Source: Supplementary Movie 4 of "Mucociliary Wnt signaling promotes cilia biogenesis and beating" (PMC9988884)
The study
The authors use the embryonic skin of the frog Xenopus tropicalis, which carries multiciliated cells (MCCs), to test whether and how Wnt signalling components affect the formation and beating of motile cilia. Genes are knocked down by injecting antisense morpholinos (Mo) into early embryos.

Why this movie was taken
It is one of a set of high-speed recordings of MCCs in live embryos injected with control, ccny/ccnyl1, lrp6 or β-catenin Mo. This one is β-catenin Mo, as printed at top left. Single panel, greyscale, no fluorescent marker; the methods describe differential interference contrast with a 20x water immersion objective to visualise cilia motion. Recorded at 993 frames per second; one second (993 frames) is shown slowed to 60 frames per second. About half of the frames in the file are distinct. No clock or scale bar is printed; the methods give a pixel size of 0.43 µm, but this file's scaling is unconfirmed. The exact embryo stage for this movie is not stated.

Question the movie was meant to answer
How do the cilia of MCCs look and move in embryos injected with β-catenin Mo, for comparison with control Mo?

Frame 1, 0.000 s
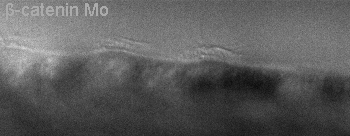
The embryo's skin is seen edge-on, with the epidermis below and the surrounding water above. Multiciliated cells are scattered among mucus-secreting and other epidermal cells, and each normally carries a hundred or more motile cilia anchored by basal bodies in its apical cortex. In each cilium, dynein motors slide microtubule doublets against one another, and the axoneme's linkages turn that sliding into bending. A fast, extended effective stroke alternates with a recovery stroke bent close to the surface, and because the basal bodies share one orientation, the tufts together drive fluid over the skin.

The morpholino blocks production of β-catenin, which relays Wnt signals to transcription and also links cadherins at cell junctions. The recording tests whether cilia still form and beat when it is reduced; how far it is reduced here is unknown.

Cilia have formed: at least two multiciliated cells bulge slightly from the epithelium and bear tufts, with probably a third at the edge of the field. Their cilia lie low, arched over the apical surface and leaning the same way, as fine, roughly parallel lines. That posture would fit a recovery phase, the end of a stroke, or cilia that are barely moving; a single frame cannot separate these.

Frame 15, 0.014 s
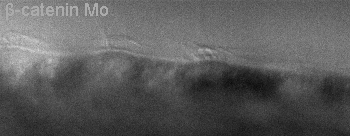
The cilia are actively bending, so axonemal dynein is working despite the β-catenin morpholino, which rules out the earlier option that these tufts were barely moving. Within 14 ms the tufts reshape while the cell surfaces beneath them stay put, so the movement belongs to the cilia and is not drift of the embryo.

On the right-hand cell, the long, smooth arch of aligned cilia breaks up into shorter, oblique strands, as neighbouring cilia reach different bend positions. On the middle cell, most cilia stay arched over the surface, but one cilium or small bundle now stands almost upright at the tuft's left edge. The partly visible tuft at the left edge of the field lifts into a fuller arch.

The upright cilia are probably starting an effective stroke or passing between strokes; direction is not yet clear. Xenopus MCCs commonly beat at some tens of hertz, so this is probably only part of one cycle, too short to judge frequency or coordination.

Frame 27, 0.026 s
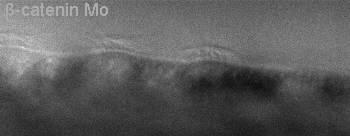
The cilia now show the two halves of a beat. The upright cilia on the middle cell are gone from view within about 4 ms, leaving the tuft low and trailing to the right. On the right-hand cell, a faint extended strand leans left at 16 ms, stands steeper at 18 ms and stands upright, farther right, at 20 ms before it is lost; an arch leaning right follows. Beneath it, a compact curved bundle shifts more slowly leftward, close to the surface, until the tuft forms one broad arch.

This suggests a fast, extended effective stroke to the right and a slower, bent recovery to the left, supporting the earlier idea that the upright cilia were starting an effective stroke. The strand is faint and may be different cilia in successive frames, so one pass is not yet proof. Such asymmetry needs dynein activity to switch between sides of the axoneme, so that regulation probably still works here. The middle cell's upright phase at 14 ms falls between two on the right-hand cell, where a fainter left-leaning strand had already stood at about 8 ms. Each tuft therefore seems to raise several groups of cilia in turn, and their order does not show whether the cells are coordinated.

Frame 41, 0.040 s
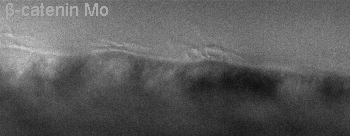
The right-hand cell goes on cycling between quick and slower movements, with neighbouring cilia at different points in the beat. The left side of its broad arch thins within about 2 ms, leaving a compact tuft crossed by oblique strands. This probably means that cilia there rose and swept rightward, although no single cilium can be followed. The curved strands then spread leftward over about 7 to 10 ms, close to the surface. By 40 ms the tuft has split into a hooked bundle and a second bundle to its left, while faint strands trail right.

This repeat supports a fast rightward stroke and slower leftward recovery. Rightward phases only some 12 ms apart probably come from groups of cilia beating in succession, so the spacing is not a single-cilium frequency. Such staggering can arise from hydrodynamic coupling between neighbours and need not be a knockdown defect.

The middle cell also makes an effective stroke: a faint strand leans left at 34 ms, stands nearly upright at 36 ms, and by 40 ms the tuft lies low with extended lines trailing right. Both cells thus beat with the same polarity.

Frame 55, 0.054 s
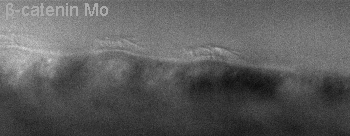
The cilia now show the effective stroke itself. On the middle cell, an extended cilium or thin bundle leans far left at 44 ms, is steeper at 46 ms, stands upright at 48 ms and tips slightly right at 50 ms, after which it is lost. The right-hand cell does the same just before: a nearly straight strand reaches up and leftward at 42 ms, is steeper at 44 ms and is gone by 46 ms. The extended part of the stroke therefore lasts only about 6 ms and runs to the right, while other cilia already lie flat and trailing right. In Xenopus skin the effective stroke points posteriorly (PMC4741028), so right is probably toward the tail. Both tufts then re-form as low, curved bundles over the next 5 to 7 ms, the right-hand one spreading leftward, as expected of recovery.

The middle cell has raised strands near 14, 34–36 and now 44–50 ms. The last two are only about 10 ms apart, too close for one group of cilia, so successive groups are probably stroking in turn and these intervals do not give the beat frequency. The right-hand cell does likewise, so which cell raises cilia first changes from one pass to the next and no fixed lag is evident.

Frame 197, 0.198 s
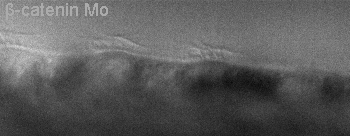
Beating is sustained: about 140 ms later, both fully visible multiciliated cells still carry tufts that bend continuously over stationary surfaces. The partly visible tuft at the field's edge also rises and falls. ATP-driven dynein activity therefore persists, with no obvious loss of amplitude.

Recovery is clear on the right-hand cell. From 177 to 191 ms its dense bundle travels leftward and sinks toward the epithelium over about 14 ms. By 198 ms oblique strands reach right again, so the stroke asymmetry is maintained. On the middle cell, a faint upright strand at 150 ms gives way to a right-trailing arch by 157 ms, the same polarity, as expected if basal bodies share an orientation.

Over these first 200 ms the two cells keep different rhythms. The right-hand tuft repeats its pattern about every 54 ms, close to 18–19 Hz, and the middle tuft about every 46 ms, close to 22 Hz. The beat of each cell is probably set within it, by its own dynein activity and ATP supply, rather than imposed by its neighbour. A milder β-catenin effect on frequency or coordination would need comparison with controls.

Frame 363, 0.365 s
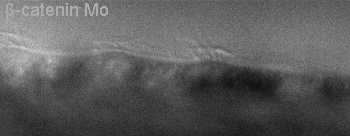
Beating continues with the same form more than 160 ms later, so the multiciliated cells show no fatigue or arrest under β-catenin knockdown. Both main tufts still bend over stationary apical surfaces, and cilia on each cell remain out of step with one another.

The same polarity recurs on both cells. On the middle cell, a cilium or small bundle stands steeply at the tuft's left edge at 331 ms; by 338 ms a long, flat line points right, consistent with a fast effective stroke. On the right-hand cell, the dense bundle retreats leftward from 338 to 351 ms, and at 353–357 ms several extended strands rise over it in turn, first leaning left and then upright, so new effective strokes begin while other cilia are still recovering. By 358 ms an arch again reaches right. This persistent asymmetry suggests that dynein switching and basal-body orientation are largely retained.

The rhythms have not changed: the right-hand tuft repeats about every 54 ms and the middle tuft about every 48 ms. The right-hand tuft's similar arches at 331 and 358 ms are only half a cycle apart, so different groups of cilia probably make them.

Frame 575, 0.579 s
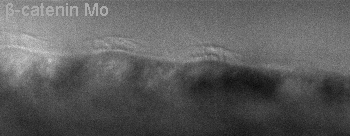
The right-hand multiciliated cell is still beating with the same asymmetric stroke some 200 ms later, and one beat is now easier to follow. A thin cilium or bundle leans far left at 536 ms, is steep at 538 ms and nearly upright at 540 ms; by 544 ms it is gone and long cilia trail right, an effective stroke of about 6 ms. A dense curved bundle then withdraws leftward from about 544 to 572 ms and sinks toward the apical surface, so recovery takes some 28 ms or more, at least four times longer. A low recovery path limits backflow, so this asymmetry would favour net flow to the right.

Other groups in the same tuft stroke in between, with strands rising at 524, 530–532 and 562–565 ms. A single raised strand therefore does not time the beat, but the whole tuft pattern still repeats every 54–56 ms, about 18 Hz. The middle cell keeps its own faster rhythm, about 21 Hz, with steep cilia at its left edge near 558–560 ms, so the two cannot stay in step.

Water above the skin is moving too: an out-of-focus body enters above the edge tuft at about 557 ms and travels rightward until it leaves the top of the field near 580 ms. This fits flow in the stroke direction, though one drifting body could have another cause. β-catenin knockdown has caused no visible arrest; a subtler slowing still needs the control.

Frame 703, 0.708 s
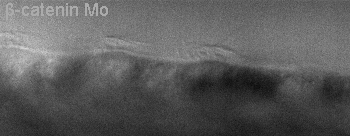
Both multiciliated cells still beat with the same polarity and similar reach about 130 ms later, so dynein-driven bending remains steady under the β-catenin morpholino.

The right-hand cell again shows that its tuft does not beat as one unit. From 660 to 673 ms a dense arch withdraws leftward from its right side, as expected of recovery. Yet a faint strand already reaches up and left at 667 ms, and others stand steeply at 688 and 701 ms. By 694 ms one bundle lies left while other cilia trail right, so different groups are in recovery and near the end of the effective stroke at once. Staggering like this is common in healthy tufts and probably smooths the flow.

Because staggered groups shift the tuft's outline, single pairs of similar arches, such as those at 653 and 701 ms, do not time the beat well. The repeat of the whole pattern stays near 54 ms, about 18 Hz, on the right-hand cell and near 48 ms, about 21 Hz, on the middle cell. The middle cell raises left-leaning to upright strands at 657–665 ms, during its neighbour's recovery, and steep cilia again near 673–677 ms, so it remains unsynchronised with it.

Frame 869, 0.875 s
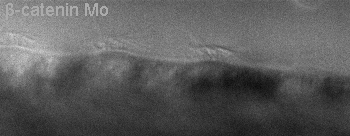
The cilia are probably driving net flow to the right: an out-of-focus body, visible only as a curved edge, appears above the edge tuft at about 765 ms and travels steadily rightward over the whole epithelium, reaching beyond the right-hand cell by 875 ms without reversing. It covers the distance between the two main tufts in roughly 40 ms, less than one ciliary beat. A second, fainter body crossed ahead of it at 710–790 ms in the same direction and at almost the same speed, and so did the body seen at about 557–580 ms. Several bodies sharing one velocity are better explained by a common current than by self-propulsion, although bath flow cannot be excluded. This agrees with the effective-stroke direction inferred from cilium shape. If the stated pixel size holds for this file, the speed is near 1 mm/s; beads over control X. laevis skin averaged about 0.6 mm/s (PMC12155070), but the height above the skin and the scale are uncertain here.

The tufts keep the same reach and polarity. On the right-hand cell, a dense bundle withdraws leftward from 828 to 841 ms as cilia recover, and strands rise again at about 857–859 ms. The rhythms stay near 18 Hz there and 21–22 Hz on the middle cell. So transport as well as beating appears to persist under β-catenin knockdown, but whether flow is weakened needs the control.

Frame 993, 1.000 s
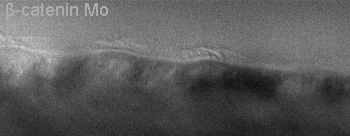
The multiciliated cells beat to the end of the recorded second with the same stroke, so the motor apparatus shows no run-down. On the right-hand cell, extended strands rise in succession: one leans left at 960 ms and is upright by 962 ms, others follow at 968–970 ms, and a conspicuous one leans left at 976 ms and stands upright at 978 ms. The middle cell raises its own steep strand at 972–974 ms, between two of these. A curled bundle then lies over the left part of the right-hand tuft at 993 ms, as expected of recovery.

The raised strands come less than 10 ms apart, far shorter than the right-hand tuft's 54–56 ms repeat, so successive groups take turns within each beat. That repeat, about 18 Hz, is unchanged since the start, and the middle cell still runs faster, at about 21 Hz. The two cells drift through all relative timings, which is why no fixed lag appears.

The large drifting body passes out of the field beyond the right-hand cell at about 895 ms, and a fainter one follows rightward from about 940 ms, so transport continues.

Under this morpholino, then, cilia form and beat directionally. If controls match, any motility defect after lrp6 or ccny/ccnyl1 knockdown would point to signalling that does not need β-catenin, provided this knockdown was effective.

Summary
Multiciliated cells in this embryo's skin form tufts of cilia whose dynein motors bend the axonemes asymmetrically. In the effective stroke an extended cilium or bundle goes from leaning left, through upright, to the right in about 6 ms; it is seen best on the middle cell at 44–50 ms and the right-hand cell at 536–544 ms. Curved bundles then return left, low over the surface, more slowly: in the best-followed beat recovery takes about 28 ms or more, at least four times as long as the stroke.

Each cell keeps its own steady rhythm. The right-hand tuft repeats every 54–56 ms, about 18 Hz, throughout the second; the middle tuft every 46–48 ms, about 21–22 Hz; and the partly visible tuft about every 48 ms, near 20–21 Hz. Within a tuft, groups of cilia stroke in turn, often about 10 ms apart, so single raised strands do not time the beat. Because the cells differ by about 3 Hz, the two main tufts slip through every relative phase about three times a second and show no fixed lag.

Several out-of-focus bodies cross the water to the right (from about 557, 710, 765 and 940 ms), three of them measured at almost the same speed, consistent with directed flow. No arrest or run-down appears by 1.000 s, and the apical surfaces stay still.

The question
Under β-catenin Mo, cilia are present on at least two, probably three, multiciliated cells and beat continuously with a rightward stroke at about 18–22 Hz. A faint flicker near 19 Hz beyond the right-hand cell is probably a fourth tuft, out of focus. The frames at 0.000, 0.040, 0.198, 0.708 and 1.000 s show tufts of similar reach in changing shapes.

The movie itself contains no control. In the paper's companion control-Mo recording, two tufts measured in the same way repeat at about 52 and 62 ms, roughly 19 and 16 Hz, so these β-catenin Mo cilia are not visibly slower. In the companion ccny/ccnyl1 Mo recording the tufts move weakly and show no clear regular rhythm; in the lrp6 Mo recording rhythm is only partial, with a faster component near 30 Hz on top of slow changes. Each is a single recording seen at its own focus and angle, so modest changes in frequency, length, number or flow cannot be judged. Knockdown strength in these cells is unknown: in other work Wnt/β-catenin signalling supports foxj1 expression and ciliation in Xenopus skin (PMC4510371), so normal cilia could also mean partial depletion. Severe loss of cilia or motility is excluded only for these cells.

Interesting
1. Each tuft keeps a regular rhythm although its cilia stroke in turn. Hydrodynamic coupling could hold them in a loose wave (fairly sure of the rhythm, unsure of the cause). Tracking sparsely labelled cilia in media of different viscosity would test this.

2. Both main cells stroke the same way but at different frequencies. Planar polarity may therefore be retained while timing is set within each cell, with coupling too weak at this spacing to entrain neighbours (fairly sure of direction and of the frequency difference, less of the cause). Basal-body and rootlet staining would test polarity; simultaneous longer recordings of many cells would show whether closer neighbours phase-lock. Controls are needed for both.

3. The drifting bodies move with the effective stroke and share one speed, suggesting a current that cilia probably drive (moderately sure; bath flow could explain it). Passive beads tracked at several heights over control and morphant skin, and over skin with paralysed cilia, would separate these. Marking morpholino-containing cells and measuring their β-catenin would show whether these cells were truly depleted.

